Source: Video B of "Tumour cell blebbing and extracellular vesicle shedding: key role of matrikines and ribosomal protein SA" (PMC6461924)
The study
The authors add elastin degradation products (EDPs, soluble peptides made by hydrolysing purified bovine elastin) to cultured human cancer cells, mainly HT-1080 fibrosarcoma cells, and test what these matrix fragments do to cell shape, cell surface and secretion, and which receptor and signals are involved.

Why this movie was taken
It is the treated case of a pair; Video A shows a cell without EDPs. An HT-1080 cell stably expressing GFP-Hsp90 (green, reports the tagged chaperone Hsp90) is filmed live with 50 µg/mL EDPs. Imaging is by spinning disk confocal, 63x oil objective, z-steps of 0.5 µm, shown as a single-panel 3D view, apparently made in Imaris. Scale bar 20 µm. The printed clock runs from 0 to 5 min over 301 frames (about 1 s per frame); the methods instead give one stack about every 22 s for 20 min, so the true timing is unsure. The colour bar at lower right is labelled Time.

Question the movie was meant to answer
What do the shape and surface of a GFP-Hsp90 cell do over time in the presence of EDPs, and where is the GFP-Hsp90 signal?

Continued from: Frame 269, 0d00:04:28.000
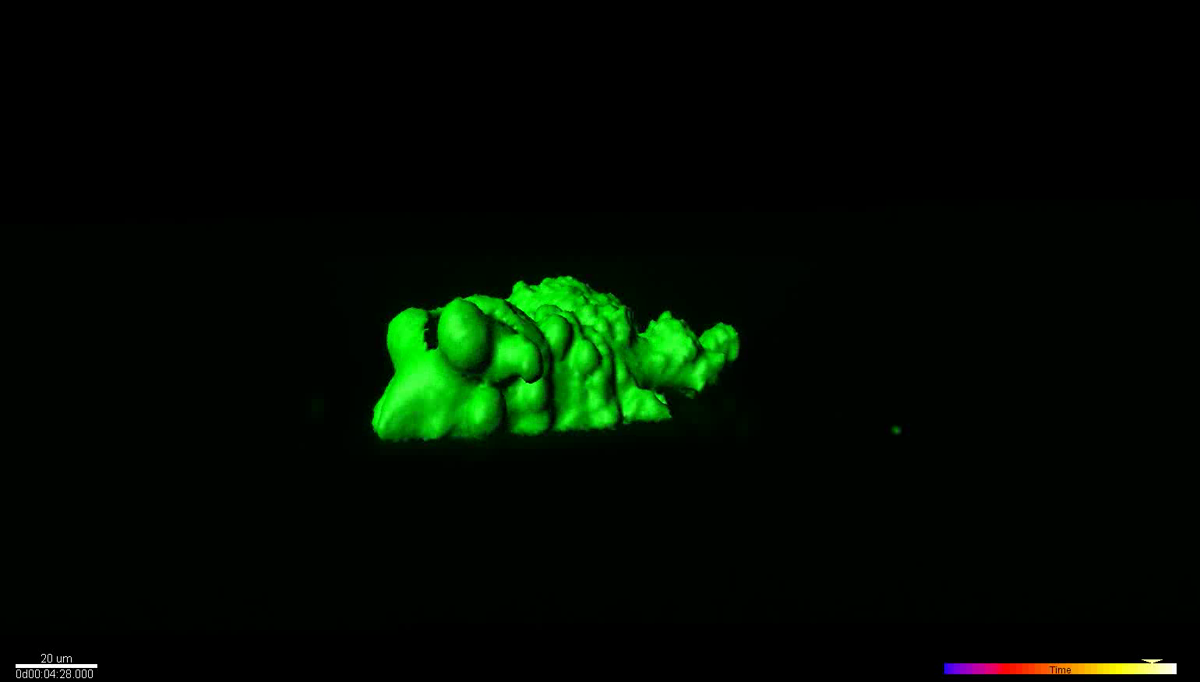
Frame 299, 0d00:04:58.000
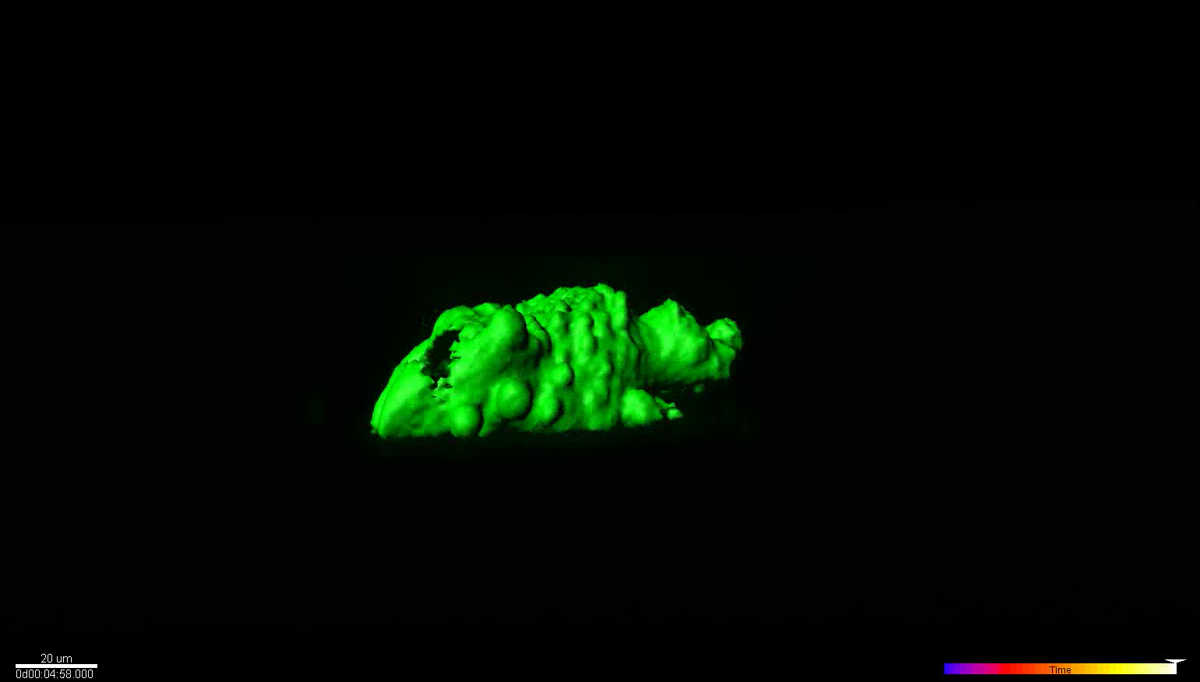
The cell ends the movie as it has cycled throughout, retracting the last burst of tip blebs while opening smaller ones in the recess behind them. The near bleb shifts about 11 µm bodyward and narrows into a shoulder, and the outer one sinks into a ramp as the foot's outer edge stays put. Below, the bleb from clock 260 rounds up to about 9 µm and moves some 8 µm bodyward at a nearly even pace. A second bleb, about 7 µm wide, appears beside it by 284 and follows, again fitting rearward cortical flow and renewed weakness near the foot.

The gap that opened between the outer and near blebs does not close. It lengthens to about 14 µm by 282, narrows to a slit around 288–290, then widens again with ragged edges to a similar length. No large bleb is filling at this time, which weakens my link between gaps and cytosol draining into new blebs; local stretching or thinning is likelier here.

At the rear, the upper extension swells smoothly while the lower process breaks into knobs and small pieces, possibly still joined by dim threads. Distant GFP-Hsp90 specks vanish quickly, so release remains unproven. Blebbing never stops, but this movie alone cannot attribute it to EDPs.

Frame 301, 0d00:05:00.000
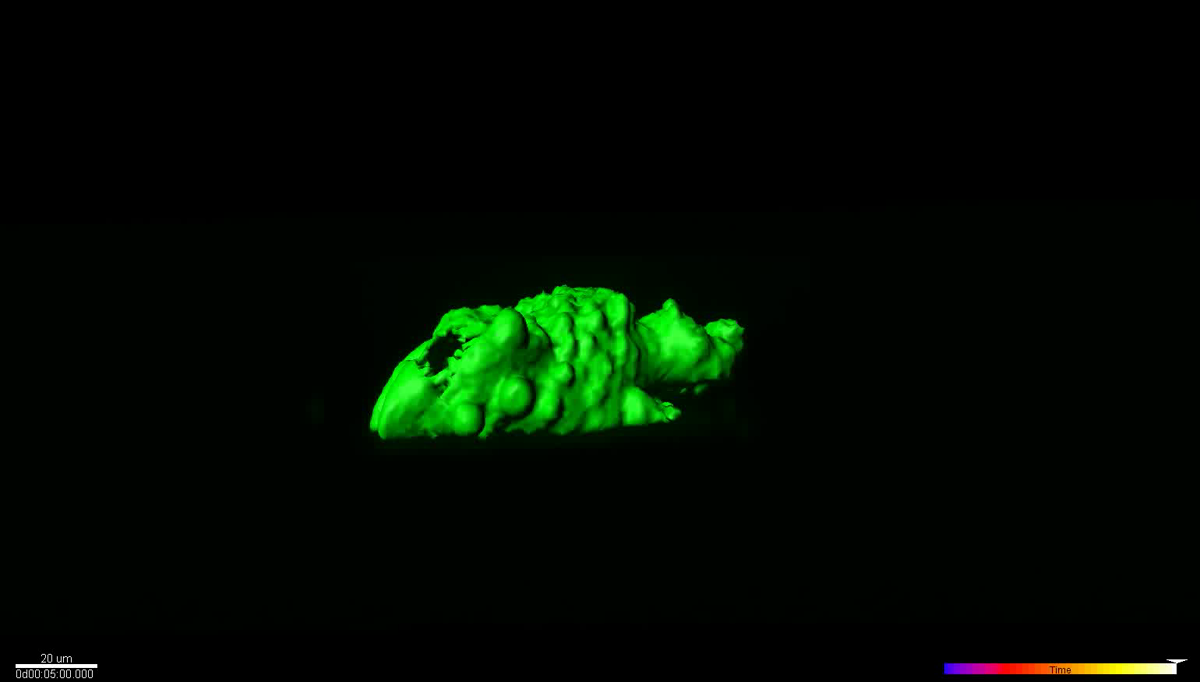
The cell barely changes in these last two clock seconds, so the movie stops mid-cycle rather than at a resting shape. The two foot blebs keep their rounded outlines and roughly 9 and 7 µm widths, while the shoulder left by the older near bleb persists. Inflation has therefore stalled there, probably before cortical contraction has overcome the pressure inside. Along the flank, some knobs join into upright columns and the rounded lobe at the lower rear tapers into the body, small changes consistent with continued retraction.

The ragged tip gap narrows a little from below while the neighbouring blebs hold their shape, which again fits local thinning better than rupture. GFP-Hsp90 remains throughout the body and blebs, with no new release visible. The movie thus shows sustained blebbing in the presence of EDPs; whether EDPs drive it depends on comparison with the untreated cell.

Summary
The HT-1080 cell repeatedly inflates and retracts blebs for the whole clock period. In other cells, actomyosin contraction pressurises the cytosol, membrane bulges where the cortex tears or detaches, and a rebuilt cortex pulls it back (PMC9337749). The sequences here fit that cycle, although actin, myosin and pressure were not measured. Already blebbed at 0:00, the cell raises two large tip domes at 0:41–0:42; the larger reaches about 26 µm tall and flattens by about 1:22. A second large pair opens farther out at 1:07 and 1:11. Giant foot blebs appear at 2:28 and 2:42, reach about 23 µm across, move bodyward and retract by 3:50, when the tip is calmer. Another burst begins at 3:54, and smaller blebs persist at 5:00. New blebs often open beside old ones. Inflation is usually abrupt and retraction usually slower. Meanwhile the cell's visible length falls from roughly 125 to 92 µm, mostly by 1:53. The view stays fixed and the foot moves little, so this is mainly rear retraction.

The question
The movie answers this partly. It clearly shows a GFP-Hsp90 cell in EDPs that stays rough and keeps blebbing: large tip lobes at 0:00, tall domes at 0:53, a giant foot bleb at 3:12 and smaller foot blebs at 5:00. The untreated cell in Video A looks different: it is elongated and low, with ruffled ends and no large rounded blebs. Video 2 shows the same recording from above, with a second blebbing cell bridged to this one, probably the hump seen behind it here. GFP-Hsp90 signal spans the body, rear extensions and blebs, usually from each bleb's first appearance, as cytosolic filling predicts. The opaque rendering cannot separate cytosol from membrane or cell surface, and dilute secretion would be invisible. Isolated specks last a single volume and do not prove release. With blebs present from the start, so few cells and uncertain timing, the contrast with Video A suggests an EDP effect but does not prove it.

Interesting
Blebs of many sizes arise at the foot and travel bodyward while its near edge stays nearly fixed (0:42–0:53, 2:35–2:47, 4:13–4:28). This could mean rearward cortical flow over an anchored base. The movement is clear; the mechanism is moderately likely. Image labelled actin, myosin II and paxillin, then inhibit myosin.

Ragged gaps open and close in the tip's upper surface while neighbouring blebs stay inflated. The first appears before 2:20, widens as the giant bleb fills at 2:28, and from above is still open at about 3:04. Another breaks open with a large bleb at 4:03 and fills by about 4:26, but a third grows until 5:00 as blebs shrink. Local drainage, thinning or a vacuole could drop GFP-Hsp90 below the display threshold; rupture seems less likely. Confidence is low to moderate. Check raw slices with a membrane dye and test entry of an impermeant dye.

The cell shortens, and its lower rear process breaks into knobs and small GFP-Hsp90-positive pieces (4:13–5:00). These could be retraction remnants carrying cytosol, perhaps still tethered. Confidence in true shedding is low. Use a sensitive membrane label, follow fragments in raw stacks, and compare fragment counts with and without EDPs.

